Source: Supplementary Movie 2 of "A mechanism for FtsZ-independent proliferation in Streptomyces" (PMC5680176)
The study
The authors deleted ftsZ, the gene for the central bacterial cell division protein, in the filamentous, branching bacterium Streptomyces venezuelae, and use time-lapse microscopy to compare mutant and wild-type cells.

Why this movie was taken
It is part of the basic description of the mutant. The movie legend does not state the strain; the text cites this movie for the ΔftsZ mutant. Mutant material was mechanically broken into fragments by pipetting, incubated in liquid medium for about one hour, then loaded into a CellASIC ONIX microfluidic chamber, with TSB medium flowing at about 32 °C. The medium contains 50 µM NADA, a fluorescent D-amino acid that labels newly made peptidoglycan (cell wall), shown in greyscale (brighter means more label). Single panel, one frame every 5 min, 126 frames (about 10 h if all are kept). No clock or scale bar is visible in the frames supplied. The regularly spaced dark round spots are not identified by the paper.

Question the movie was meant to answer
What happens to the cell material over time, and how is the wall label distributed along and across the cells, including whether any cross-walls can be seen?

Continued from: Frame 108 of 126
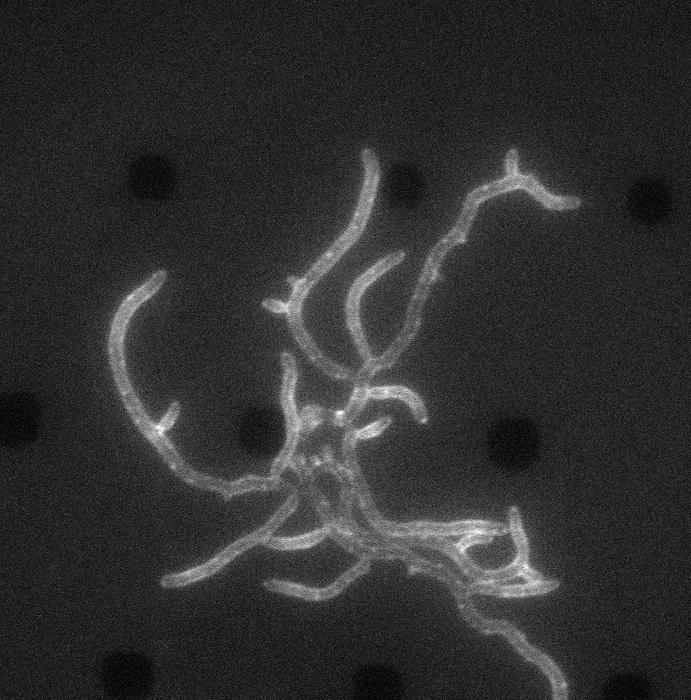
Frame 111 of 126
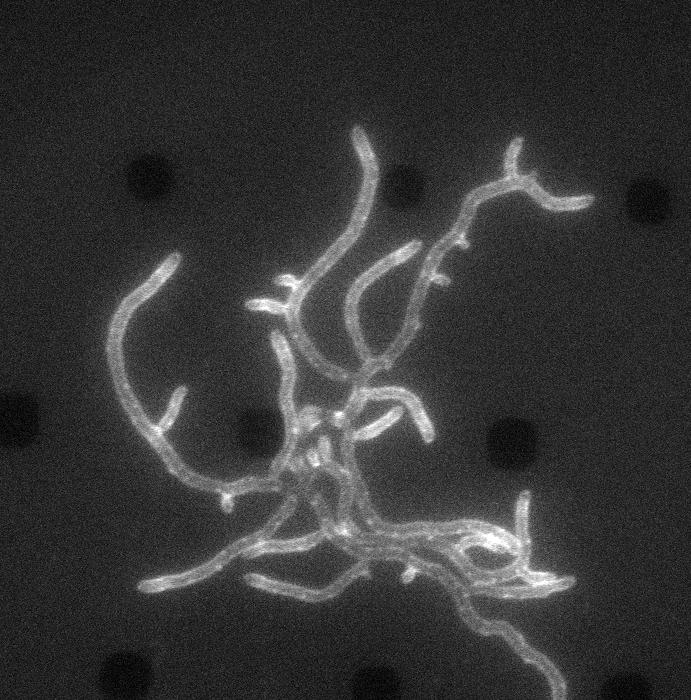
The mycelium is starting a wave of branches while its visible tips keep their pace. Small bumps on older walls become short pegs or knobs within 15 minutes: two along the upper right-hand arm, one on the outlying curved hypha, one on a lower arm and one beside an existing peg. Two knobs in the old core also lengthen. Probably several leftover DivIVA clusters have grown large enough to organise wall synthesis.

Most established tips advance about 1.5 hyphal widths, and several now end in a brighter NADA segment. On two isolated hyphae this segment includes the wall laid while label was absent: its signal has about tripled and now matches newer wall, while sides further back do not recover. NADA is therefore taken up behind the apex for some 15 to 20 minutes after wall is laid, which favours exchange or continued thickening near the tip over labelling at the apex alone. In pole-growing mycobacteria such probes report L,D-transpeptidase remodelling (PMC6191288); the enzymes are unknown here.

The long lower arm reaches the young upright branch and bends along it, with a short neighbouring branch curving beside it, as expected from contact steering; overlapping walls make that junction bright, with no sign of fusion. No clear cross-wall appears, though bud necks remain unresolved.

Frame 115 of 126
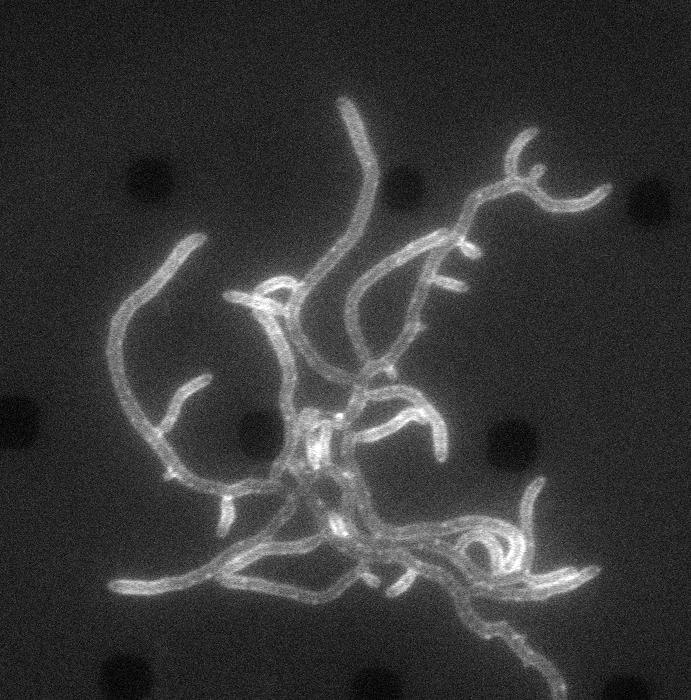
The mycelium is now crowding itself: tips keep their earlier pace, about two hyphal widths in 20 minutes, but more of them run into older hyphae. The young curved branch from the upper fork reaches the upper right-hand arm and begins to follow it. A short core branch meets its bent neighbour, and the inner upright arm grows into the two young pegs, one of which arcs down to meet the other. Near the lower arms, the end of the long arm and the short branch beside it curl together, one nested inside the other, in a pocket of neighbours. Wall synthesis evidently continues after contact, and the tips are probably deflected mechanically or slide over one another; none shows fusion.

The recent pegs lengthen into strongly NADA-labelled tubes. Small bumps enlarge near the upper fork, at the upper arm's turn and on the outlying hypha, so leftover polarity sites are probably still maturing.

Several young branches have bright spots at their bases, notably on the outlying hypha. These could be junction walls seen in overlap; none resolves into a clear cross-wall.

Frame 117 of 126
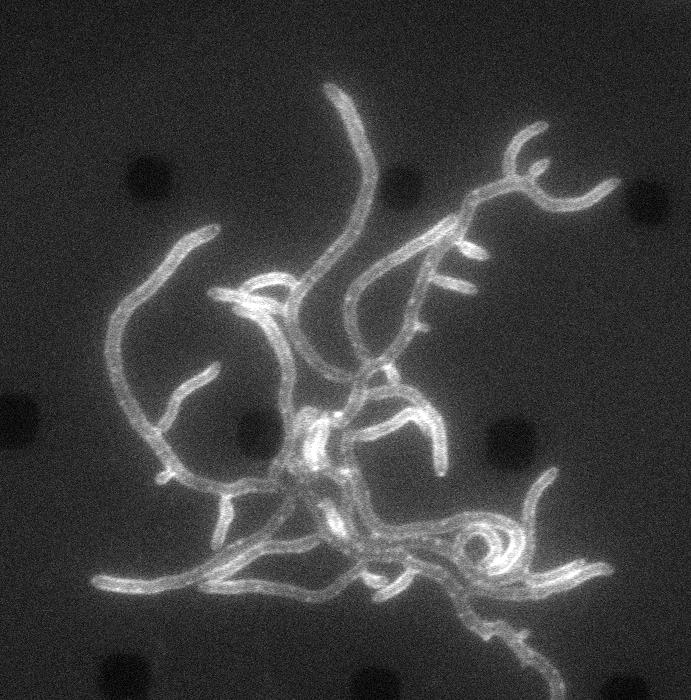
The mycelium keeps turning recent bumps into working tips without slowing its established ones, which advance about one hyphal width in these ten minutes. The bumps near the upper fork, beside the upper arm's turn and on the outlying hypha become short pegs, the first reaching the arched core branch below it. A smaller bump on the upper right-hand arm gains only a narrow spike, so young sites differ in pace, perhaps because their DivIVA clusters differ in size. Three small bumps also rise close together along the kinked lower arm, where only faint foci stood ten minutes earlier, and an older bump below the lower arms lengthens against its neighbouring peg.

The two confined tips curl further, the inner one into an almost closed ring. They are probably steered by surrounding walls and by each other, although a persistently off-centre growth zone could do the same. A knob in the lower core lengthens into a rod over older hyphae, so its strong signal comes from a growing branch seen against overlapping walls, not a cross-wall. Bright branch bases persist, but still none resolves into a clear septum.

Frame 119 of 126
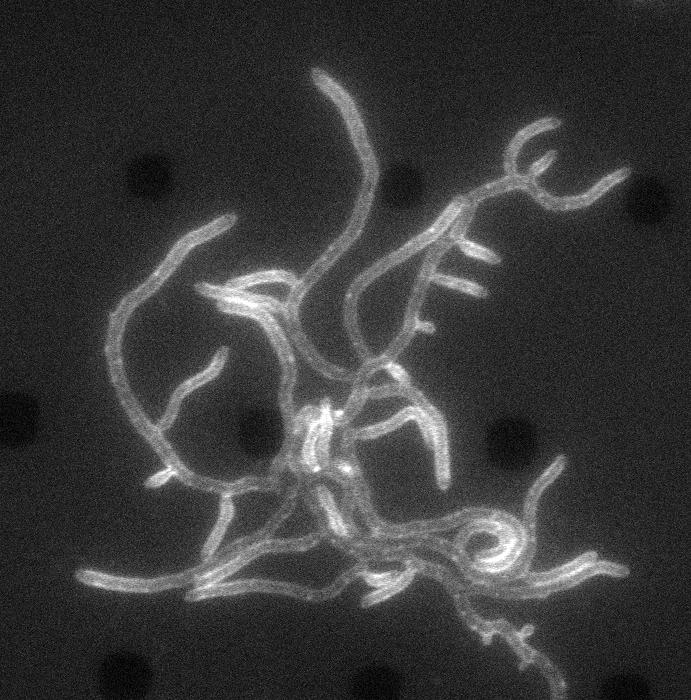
The mycelium keeps its established tips advancing at about one hyphal width in ten minutes, and its slower sites are now catching up. The site on the upper right-hand arm that had made only a narrow spike becomes a short, blunt peg, so it was delayed rather than failed. On the kinked lower arm that leaves the field, three small bumps grow into distinct knobs along one short stretch. Such clustering probably reflects several DivIVA remnants left where the growth zone wavered, although DivIVA is still unseen.

In the old core, the bright rod lengthens past the old bulb and resolves into two NADA-labelled side walls around a darker interior, so it is a growing hypha. The intense spot beside it still does not extend. The outlying hypha's downward branch reaches the long lower arm, and the peg below the upper fork begins to run along the arched branch, with no sign of fusion. The two confined tips wind further into their shared coil.

Small foci and bright branch bases persist, but no clear cross-wall spans a hypha.

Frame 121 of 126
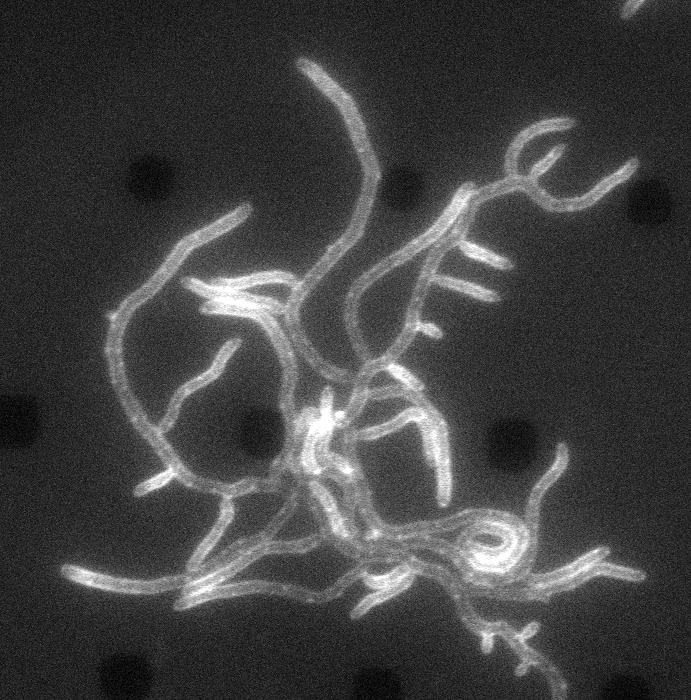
The mycelium keeps its established tips advancing about one hyphal width in ten minutes, while recent bumps mature into branches. The three clustered knobs on the kinked lower arm become short pegs, and the late peg on the upper right-hand arm lengthens. A small new bump stands out on the outer side of the outlying hypha's old bend, again probably a polarity remnant reactivating; in other Streptomyces work, branches also favour the outer side of curved hyphae (PMC3297577).

The branch from the upper fork stops following the upper right-hand arm and its tip projects beyond that arm's bend. It probably slid across its neighbour, so contact redirects growth only weakly here. The confined pair winds further into its coil, still building wall.

In the old core, one intense NADA spot now joins a short, bright rod. It may be a bud growing partly toward the viewer, which would correct my view that such spots do not extend; the spot near the old bulb stays compact. A separate tip also enters the field, its origin unseen. No clear cross-wall appears.

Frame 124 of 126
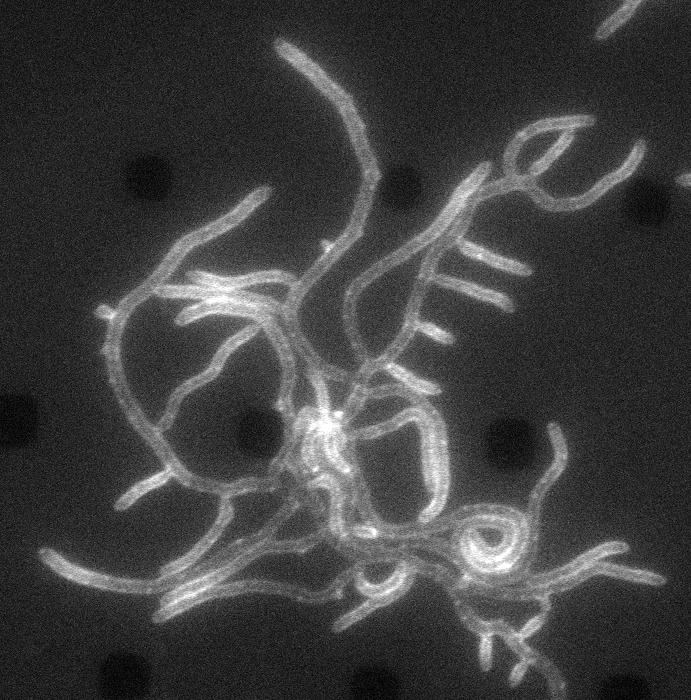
The mycelium is still converting older wall into new branches while its established tips advance about 1.5 to 2 hyphal widths in 15 minutes. The bump on the outlying hypha's bend becomes a knob, another bud emerges on the flank of the long curved upper branch, and smaller ones appear at a lower arm's kink and on the inner upright arm. A bud from the long lower arm grows toward one of the lengthening clustered pegs until the two meet, with no resolvable fusion.

In the lower core, a compact bright NADA spot elongates into a short rod with two labelled sides. At least some intense spots are therefore early growth sites, probably seen partly end-on, and not cross-walls; the spot near the old bulb still does not extend.

The paired arched branches outgrow each other and the longer tip hooks inward near the lower arms. The outlying hypha's inner branch reaches the inner upright arm, one of the bundled upper pegs reaches the outlying hypha itself, and the confined pair stays coiled. No clear cross-wall spans a hypha.

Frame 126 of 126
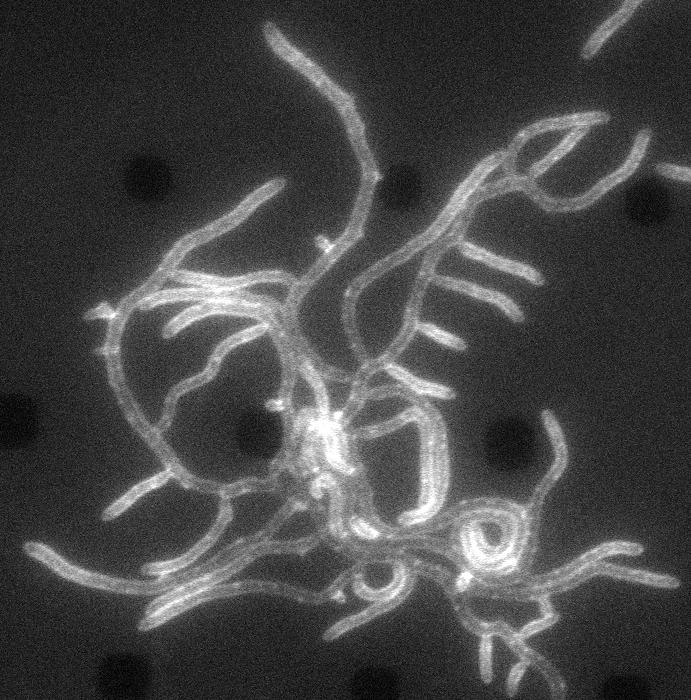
The mycelium ends the movie still growing by tip extension and branching, with established tips advancing about one hyphal width in these ten minutes. The bud on the inner upright arm becomes a distinct knob, and another beside the coil swells and brightens. The long curved upper branch's bud and the knob on the outlying hypha's bend lengthen with flared, uneven ends, perhaps because young growth zones are splitting or not yet focused. A second bump stands out near that bend. The branch from the upper fork reaches the base of the arched branch near the upper arm's end, and the peg and bud that met now form one kinked line; wall contact is clear, but fusion is not.

Over roughly ten hours, one fragment has built a branched network, joined at the field's edges by hyphae of unseen origin. NADA is strongest in young branches and along side walls, and there is no clear cross-wall. This fits growth without FtsZ-dependent septation. Crowded core walls and branch necks remain unresolved, and the movie contains no wild type to show what a labelled septum would look like.

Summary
One hyphal fragment, presumably ΔftsZ, rebuilt a branched mycelium in about 10.4 h. For the first 1.8 h it widened more than it lengthened: NADA-labelled wall expanded both ends by about 60% into rounded caps while length grew by under 20%, suggesting diffuse synthesis under turgor. By 3.2 h growth had become polarised, with a tube from the upper end and a fork at the lower. Four arms were present by 4.5 h and a side branch by 5.8 h. Young tips sped up roughly 1.5- to twofold, then held near 0.4–0.5 hyphal width per 5 min. From about 7 h new tips appeared increasingly often on older wall, many at bends and near forks, so growth then rose mainly with tip number; labelled area doubled about every 1.4 h between 4.5 and 8.8 h. DivIVA clusters probably mark these sites and recruit wall synthesis, but DivIVA was not imaged. At 8.8 h medium fluorescence vanished for one frame, yet tips kept growing. By the end hyphae met, bent, crossed and coiled without visible fusion. Vegetative tip growth and branching therefore continued with no clear sign of septation.

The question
The first part is answered clearly: the fragment survives, swells, repolarises and becomes a branching network (frames 1, 17, 39, 55, 126). Label distribution is also fairly clear. NADA follows both side walls around a darker interior and is strongest in young branches and recently built segments; older wall dims, and extreme tips are often dimmer than the wall behind (frames 71, 102, 115). Cross-walls are answered only partly. No clear labelled line spans a hypha, most convincingly in long isolated arms at frames 102, 115 and 126. Branch necks and the crowded core are unresolved, and no wild type is shown. NADA would also miss membranes without wall, which cross hyphae of S. coelicolor ftsZ mutants (PMC4990651), so the absence of cross-walls does not show one open compartment.

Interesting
First, the fragment swells before forming tubes. It may have lost its tip polarity complexes through shearing and had to rebuild them. The swelling is certain, the cause a guess. Imaging fluorescent DivIVA in mutant and wild-type fragments, sheared and unsheared, would test this.

Second, when medium fluorescence drops at frame 107, wall newly made at the tips is dimmer than usual. Five minutes later it has partly filled, and by frame 111 it is about as bright as newer wall, while older sides do not recover. NADA therefore enters wall just behind the apex for some 15–20 minutes after it is laid. Transpeptidase exchange, as in mycobacteria (PMC6191288), or continued wall thickening could do this. The pattern is measured on two tips and one lapse; the mechanism is uncertain. Deliberate label pulses and washouts, with inhibited or deleted transpeptidases, would separate these.

Third, several branches arise at old bends, for example on the upper arm's turn (frames 102–106) and the outlying hypha (frames 121–126), both on the outer side. In S. coelicolor most new DivIVA foci split from tip foci, and an outer-side preference is known (PMC3297577). Polarity remnants may stay where growth changed direction, or wall curvature may favour new sites. The association is visible here but uncounted. Tracking DivIVA, and comparing branching in hyphae bent by channels, would discriminate.

